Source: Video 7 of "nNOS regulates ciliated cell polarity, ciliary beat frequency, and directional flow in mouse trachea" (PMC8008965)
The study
The authors ask what neuronal nitric oxide synthase (nNOS) and nitric oxide do in the multiciliated cells lining the mouse trachea, using nNOS-null mice, inhibitors, NO donors and a cGMP analog.

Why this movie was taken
To follow the same ciliated cells before and after a drug. A flattened, living tracheal explant from an nNOS knockout (KO) mouse sits in a perfusion chamber with slowly pumped medium; a valve switches to medium containing 8-Br-cGMP, a cell-permeant cGMP analog. Left panel: nNOS KO before the drug. Right panel: the same region with 8-Br-cGMP. Green: cilia stained live with fluorescent wheat germ agglutinin. Red spots: presumably the 0.2 µm fluorescent beads added to show fluid flow (colour not stated). Methods give typical acquisition at 65 frames per second for 5-10 s. The printed clock runs from 00:00 to 06:36 "sec", read here as 6.36 s. Scale bar 10 µm.

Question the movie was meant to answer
Do ciliary beating (its rate and direction) and bead movement differ between the two recordings, and if so, how and in which cells?

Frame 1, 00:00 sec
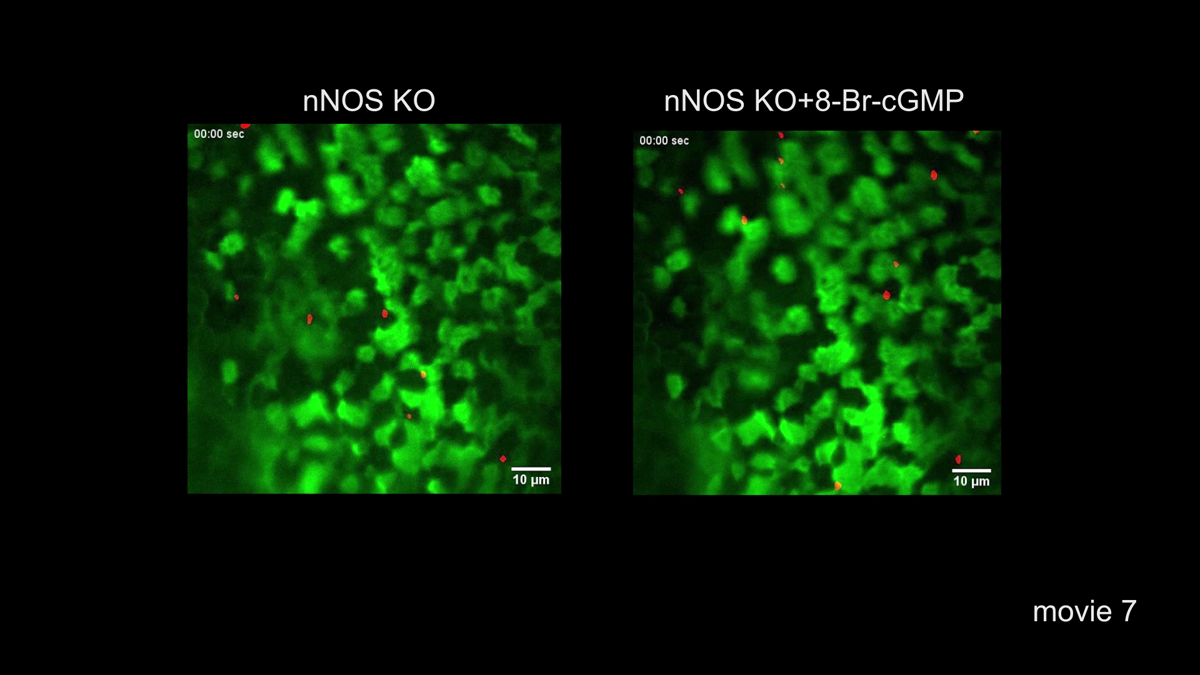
Multiciliated cells of the tracheal lining appear here as wheat germ agglutinin-labelled tufts, each a few micrometres across. The lectin binds sugars on the ciliary membrane, so a patch is one cell's cilia seen from above, or several neighbouring cells' where patches merge. The dark gaps are probably mostly the apices of non-ciliated cells, such as secretory cells, although cilia out of focus would also look dim.

In a healthy trachea, axonemal dyneins burn ATP to bend hundreds of cilia per cell, typically around 10-20 times a second. Aligned basal bodies point the strokes the same way, driving fluid and mucus toward the larynx. In other airway studies, nitric oxide activates soluble guanylyl cyclase, and the resulting cGMP, partly through protein kinase G, can speed beating. These cells lack nNOS, though other NO synthases may remain. 8-Br-cGMP enters cells and bypasses both NO and the cyclase, so it asks whether the downstream machinery can still respond.

The same chain of bright tufts runs through both recordings, so cells can be matched before and after drug. The tissue has kept its ciliated cells without nNOS, and a few presumed beads lie over it in each condition. One instant cannot reveal beat rate, stroke direction or flow.

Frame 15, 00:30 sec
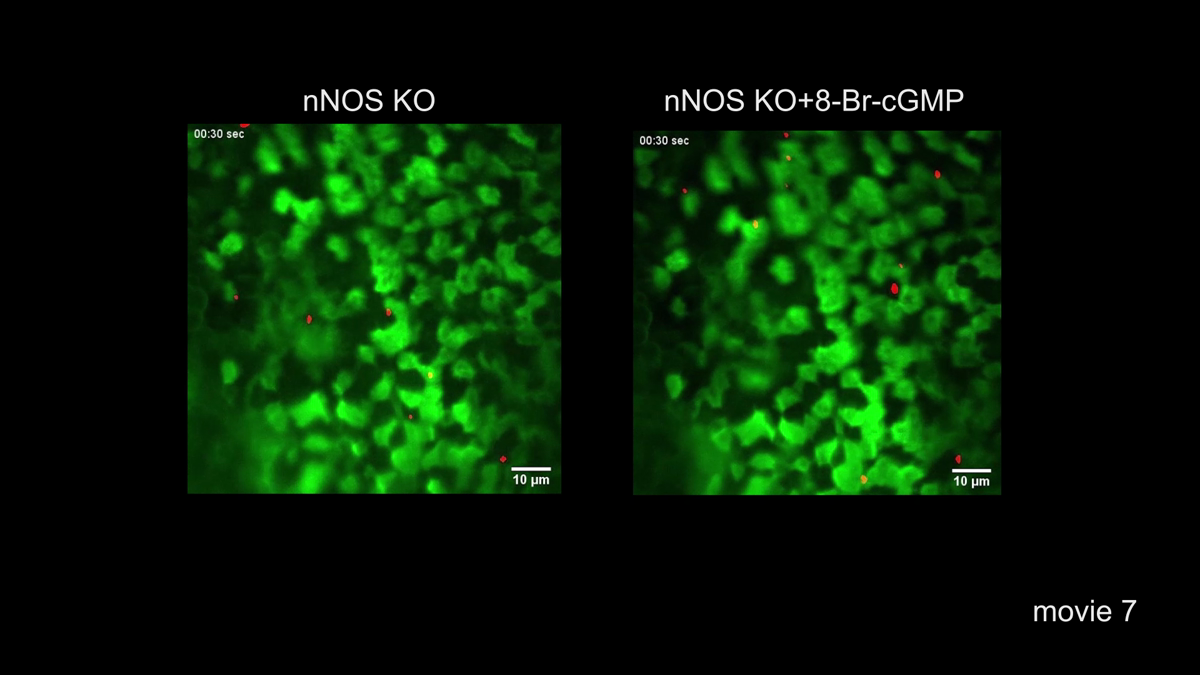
With 8-Br-cGMP present, cilia on these nNOS-null cells beat faster and the fluid over them carries beads farther. The lower of the two bright central tufts, the same in both recordings, completes little more than one slow sweep here before the drug but about four with the analog. Before the drug, most beads barely move; the two over the brightest tufts creep about 1 and 2 µm. With the analog, most beads advance about 1-3 µm and one over a dense ciliated patch travels about 7 µm, all broadly in the same direction, while at least one stays put and is probably stuck.

The clock rolls over at 60 and probably counts frames acquired at 65 per second, so this interval lasts about 0.46 s and the fastest bead moves about 15 µm/s. The tufts keep their places, so the beads move relative to the tissue. Both changes fit cGMP, probably through protein kinase G, speeding dynein-driven bending without nNOS. But fluid also moves faster just above cilia tips, and the pump adds flow, so bead height or perfusion could contribute to the bead difference.

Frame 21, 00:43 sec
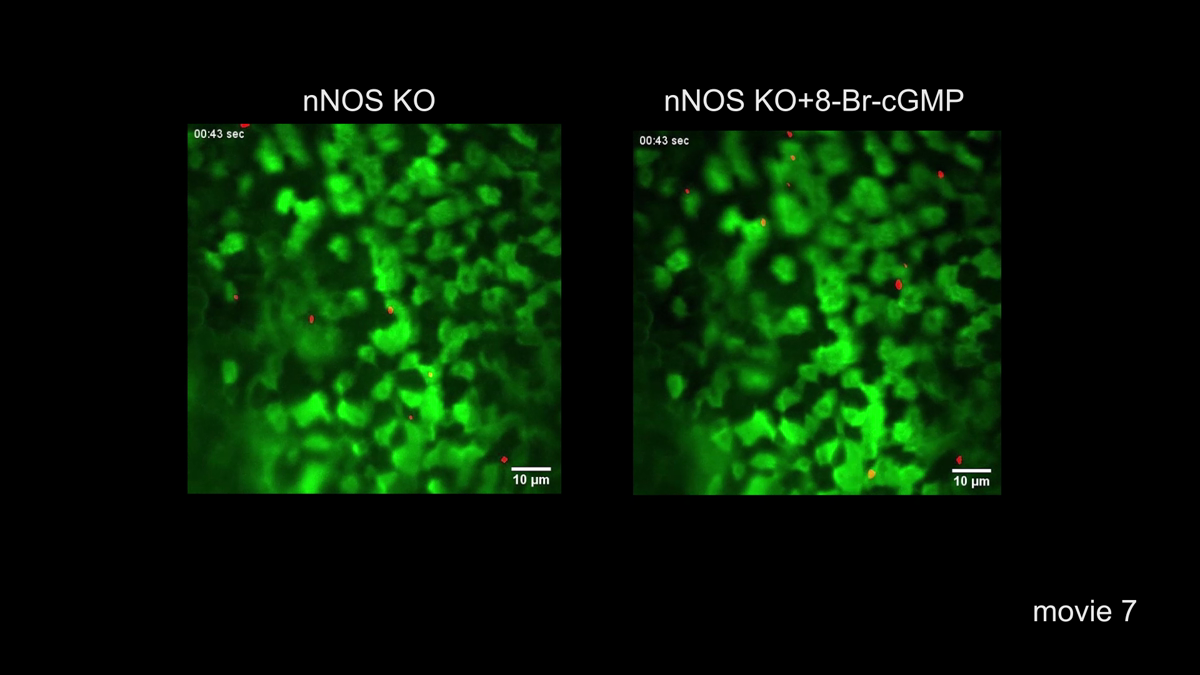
Fluid above the analog-treated cells keeps streaming, so the faster transport is sustained and not one bead's brief jump. In about 0.2 s, two beads over bright ciliary tufts advance about 2.5 and 2 µm (roughly 10-13 µm/s), a third about 1.5 µm, and several others about 1 µm. Before the drug, one bead between the bright central tufts moves about 0.8 µm; the bead over the lower tufts stalls, and the rest hardly move.

The one mobile untreated bead heads broadly the same way as the treated beads, which favours faster pumping by cilia already aligned in one direction over a change in stroke orientation, though one bead is slim evidence. Basal bodies anchored in the cell cortex probably fix that direction, while cGMP signalling may raise dynein activity within each axoneme. The interval spans only about half of one untreated sweep of the lower central tuft, so slow beating alone could leave untreated beads waiting between strokes. Perfusion along the same axis, or beads at different heights, could still mimic part of the difference.

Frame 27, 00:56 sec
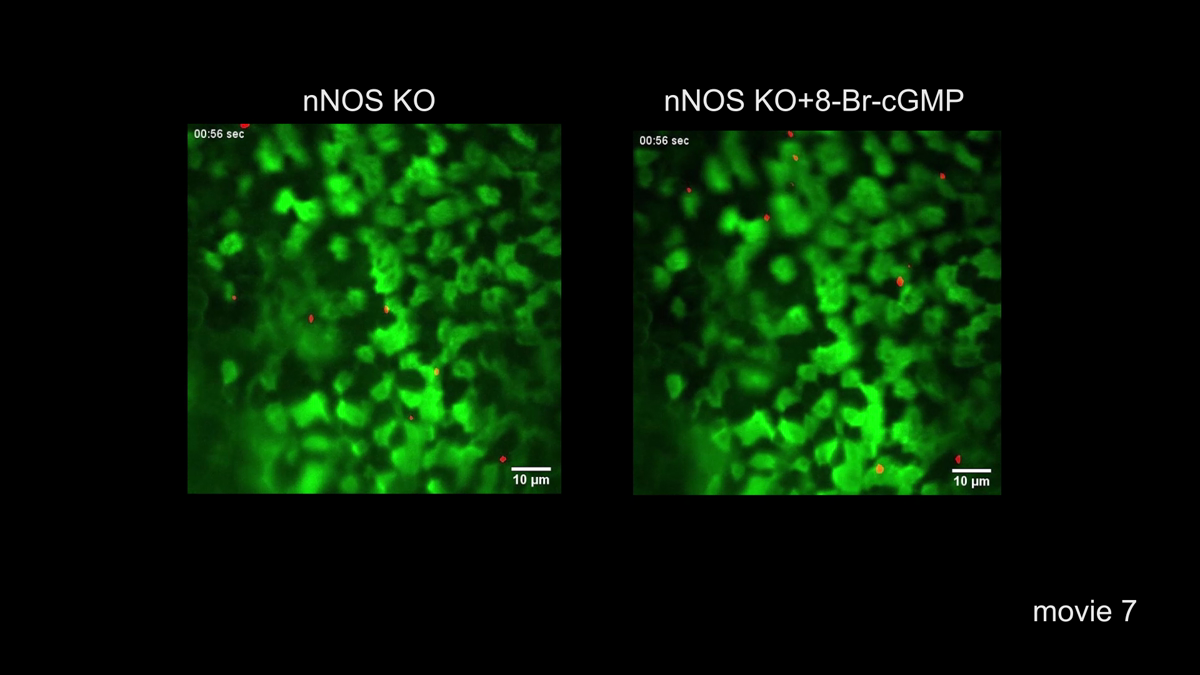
The fluid over the analog-treated cells stays fast and mostly unidirectional, while transport before the drug looks uneven from place to place. With 8-Br-cGMP, the bead over the dense lower tufts advances about 2.5 µm in 0.2 s (roughly 13 µm/s). One beside an upper tuft covers about 1.5 µm, and most others move 1 µm or less in broadly the same direction.

Before the drug, one bead over bright cilia speeds up to about 1.7 µm (roughly 8 µm/s), so these nNOS-null cilia can probably still propel fluid locally. The bead over the next tuft slips about 1 µm nearly the opposite way, so untreated beads do not all move one way. Weak or poorly coordinated beating, a recovery stroke or an eddy could explain the reversal; uniform perfusion alone would not. The neighbouring lower central tuft covers only about half of one slow sweep in this time, so a single recovery phase could last long enough to carry a bead backward. Higher cGMP may make pumping more consistent, but so few beads cannot establish that.

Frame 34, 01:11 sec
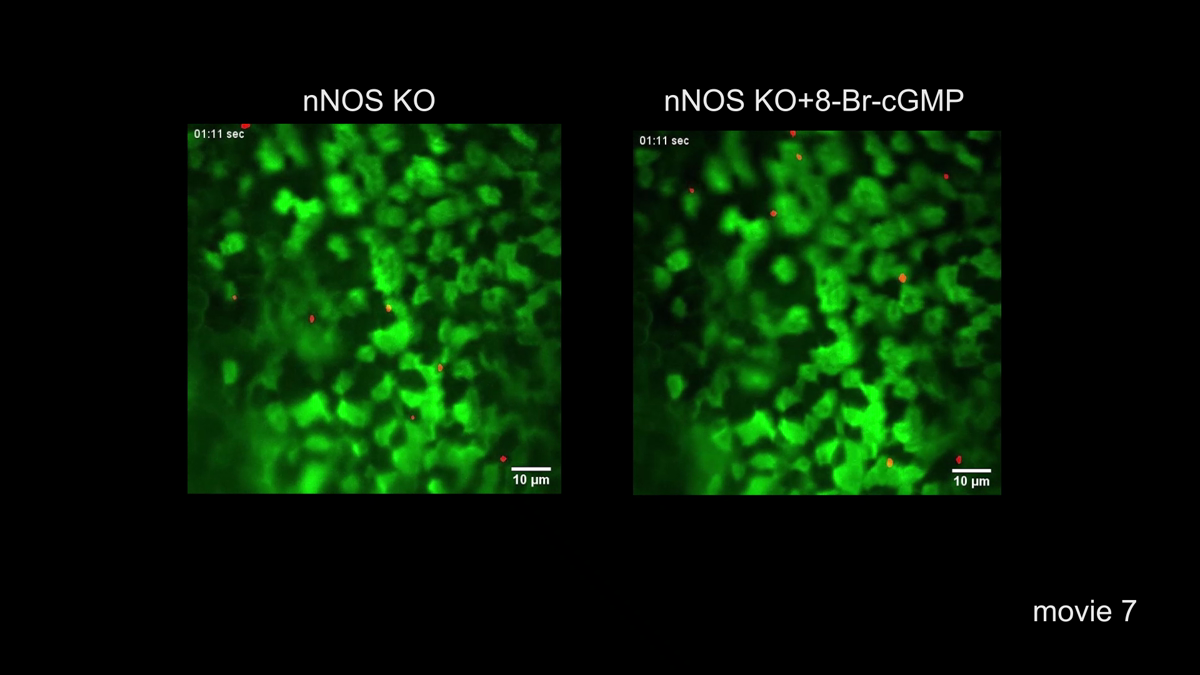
Before the drug, transport over the nNOS-null cilia is intermittent. Two beads over neighbouring bright tufts stall for most of the interval, then advance almost together, about 0.6 and 1.5 µm net, while the others barely move. The earlier reversal was therefore brief. The lower central tuft completes less than one sweep in these 0.23 s, so slow, partly coordinated strokes may explain the stop-and-go, although a perfusion pulse could also produce it.

With 8-Br-cGMP, the same tuft beats about twice, and transport is farther and steadier. The bead over the lower dense cilia progresses about 3 µm and one near an upper tuft about 2 µm, with most others near 1 µm in the same general direction. More frequent power strokes, perhaps through protein kinase G, would smooth the flow this way, because each bead waits less time between pushes.

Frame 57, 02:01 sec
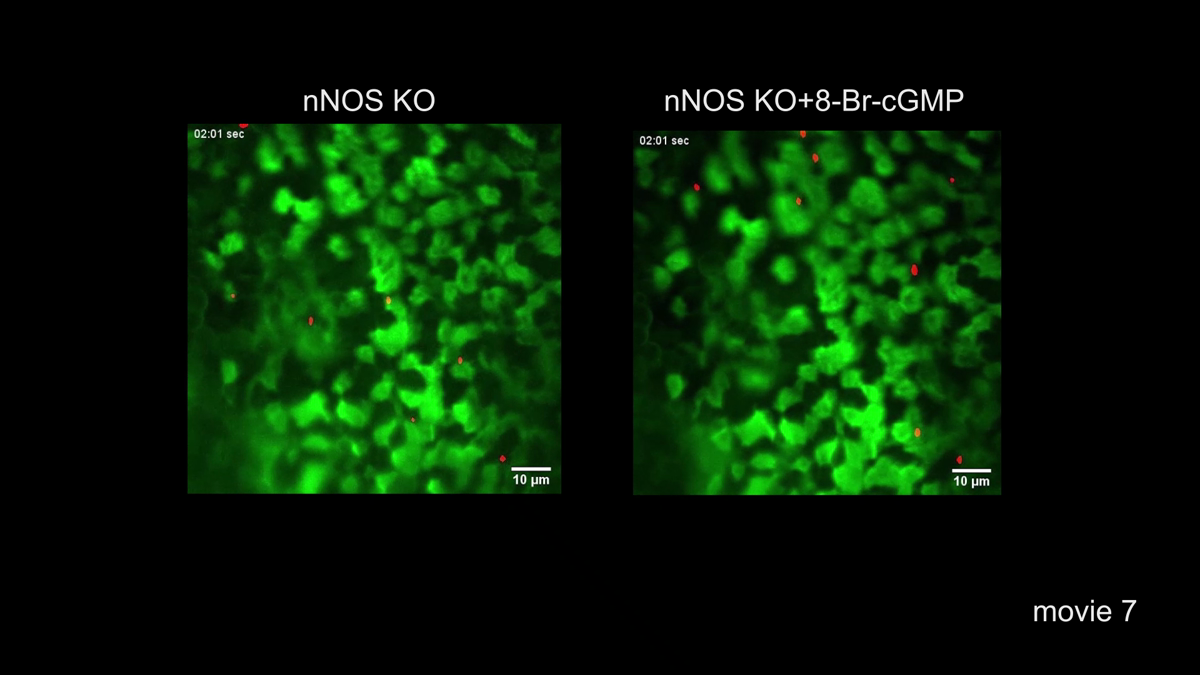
The nNOS-null cilia pump in an uneven patchwork before the drug, while with 8-Br-cGMP transport reaches farther over most of the same region. Before the drug, the bead leaving the bright lower tufts advances about 5.5 µm in fits and starts, so some of these cells move fluid well without nNOS. The bead over the neighbouring upper tuft makes only about 2 µm, at a steep angle to the first, and the rest shift less than 1 µm, two of them slightly backward.

With the analog, the bead over the dense lower cilia covers about 10 µm and one over an upper patch about 7 µm, both steadily. Others travel 1.5-4 µm, and one is still stuck. Their paths fan out, so flow probably follows locally differing stroke axes.

The cilia themselves now give a clear comparison: in about 0.77 s the lower central tuft sweeps twice before the drug and about six times with the analog. Faster dynein cycling downstream of cGMP therefore probably drives much of the wider transport, with bead height and perfusion remaining as lesser unknowns.

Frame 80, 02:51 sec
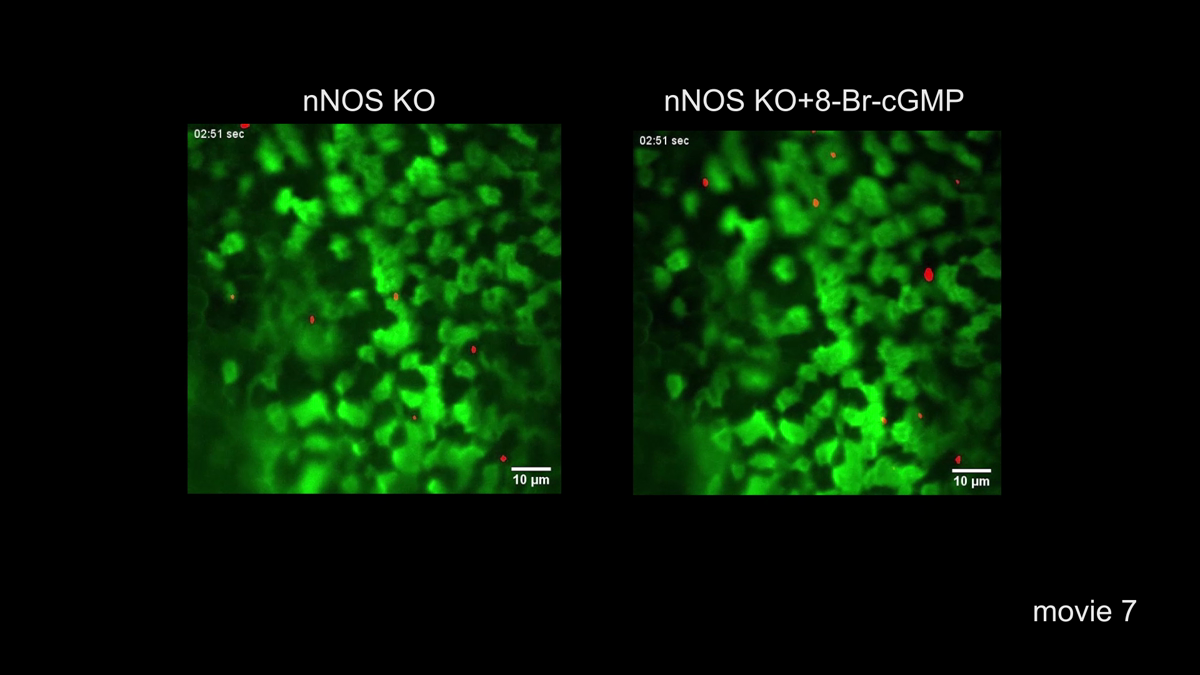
The gap in transport narrows: before the drug, the nNOS-null cells' best transport now matches that of most beads under 8-Br-cGMP. One untreated bead beyond the bright lower tufts advances about 4.5 µm, and its upper neighbour about 2 µm. Both rock back by roughly 1-1.5 µm on the way. The upper one swings about every 0.3 s, close to the slow sweep of the lower central tuft beside it, which beats twice in this interval. These beads probably ride near cilia tips, pushed by power strokes and tugged back by recovery strokes. The remaining beads barely shift, and any stuck to tissue would exaggerate the deficit.

With the analog, that tuft still beats about six times. Four beads over different patches each travel about 4-5 µm, two others about 1.5-3 µm, and one stays stuck. The bead near the lower dense cilia slows and turns while shrinking, so it has probably changed height and entered a different flow layer. Faster beating here brings more widespread and smoother transport, not a uniform gain in distance.

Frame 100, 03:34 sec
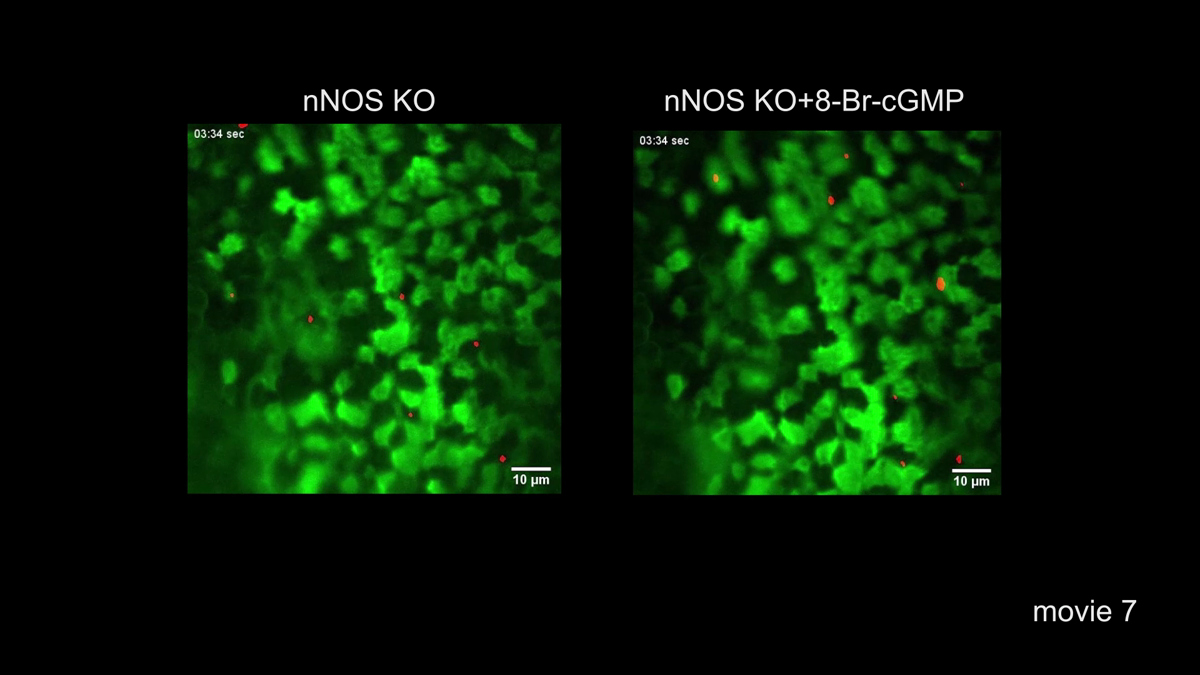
Under 8-Br-cGMP, the nNOS-null epithelium keeps moving fluid over most patches, while before the drug these cells mostly shuffle it back and forth. In the untreated recording, the bead between the two bright central tufts swings about 1.5 µm repeatedly and nets about 1.5 µm. The tuft just below it sweeps its cilia slowly, about twice in 0.67 s, a pace similar to the bead's rocking, which supports the idea that it rides near cilia tips. A bead beyond the lower tufts advances about 1.5 µm, then stalls; one over the lower cilia creeps about 1 µm roughly the opposite way, and the rest hardly move.

With the analog, the same central tuft beats about six times. Five beads progress about 3-6.5 µm with little reversal, the farthest beside the dense lower cilia; another makes about 1.5 µm, and the stuck one stays put. Two paths angle toward each other, so local flows converge, probably set by neighbouring cells' stroke axes. One treated bead leaves focus, so depth still matters. Steadier pumping fits the more frequent strokes.

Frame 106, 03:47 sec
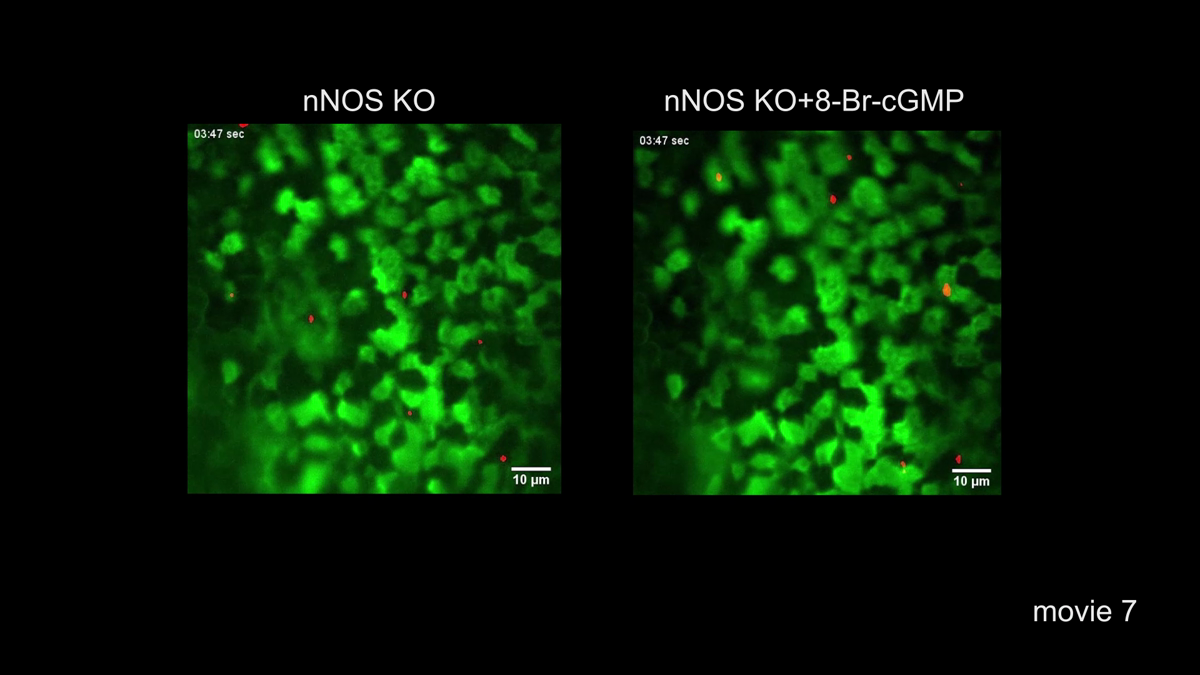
The cGMP-treated epithelium still moves fluid, but its advantage narrows over this short interval of about 0.2 s. With 8-Br-cGMP, the large bead over the outlying ciliated patches advances about 2 µm and three beads over the upper tufts only 0.6-0.9 µm each. Two others barely move, and the one beside the dense lower cilia disappears, probably out of the focal plane. Transport is therefore patchy here too.

Before the drug, the bead beyond the lower tufts resumes after its stall and gains about 1 µm while shrinking, so it may be entering another flow layer. The bead between the central tufts swings about 1 µm, slips partly back and nets roughly 0.8 µm; the rest hardly shift.

That rocking, without clear counterpart in the treated beads, still fits weak or poorly rectified strokes in nNOS-null cells, with cGMP signalling probably making pumping steadier. The lower central tuft covers only about half of one untreated sweep in this time, so the narrowed gap partly reflects which phase of a slow beat was caught.

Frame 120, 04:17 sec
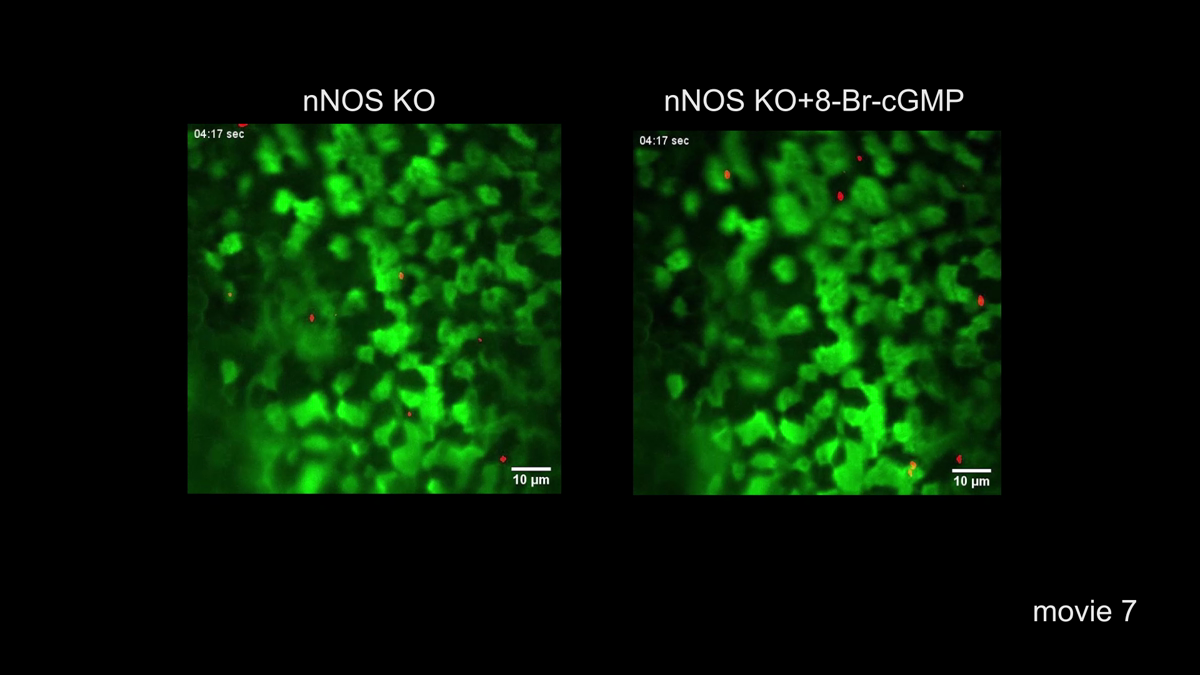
Before the drug, the nNOS-null cilia at one spot break out of shuffling into real transport. The bead between the central tufts advances about 3.5 µm toward the upper tuft, stalls, slips back about 1 µm, then surges again for a net gain of about 5 µm. The tuft below it sweeps about twice in these 0.47 s, and the two surges are spaced by roughly one such sweep. That stop-and-go fits a bead riding near cilia tips, now probably caught by better-rectified strokes, although a strict lock between bead and tuft cannot be shown. The other untreated beads hardly shift, so pumping stays patchy.

With 8-Br-cGMP, the same tuft beats about three times or more, and transport spreads again: the large bead over the outlying patches travels about 9 µm without clear backward steps, and four others gain about 2-2.5 µm. Others move about 1 µm or stay stuck. Most treated beads head roughly across the untreated bead's path, but none sits over that same tuft, so bead paths cannot reveal a change in stroke axis. Faster cilia could explain the wider, smoother flow; bead height and perfusion may add to it.

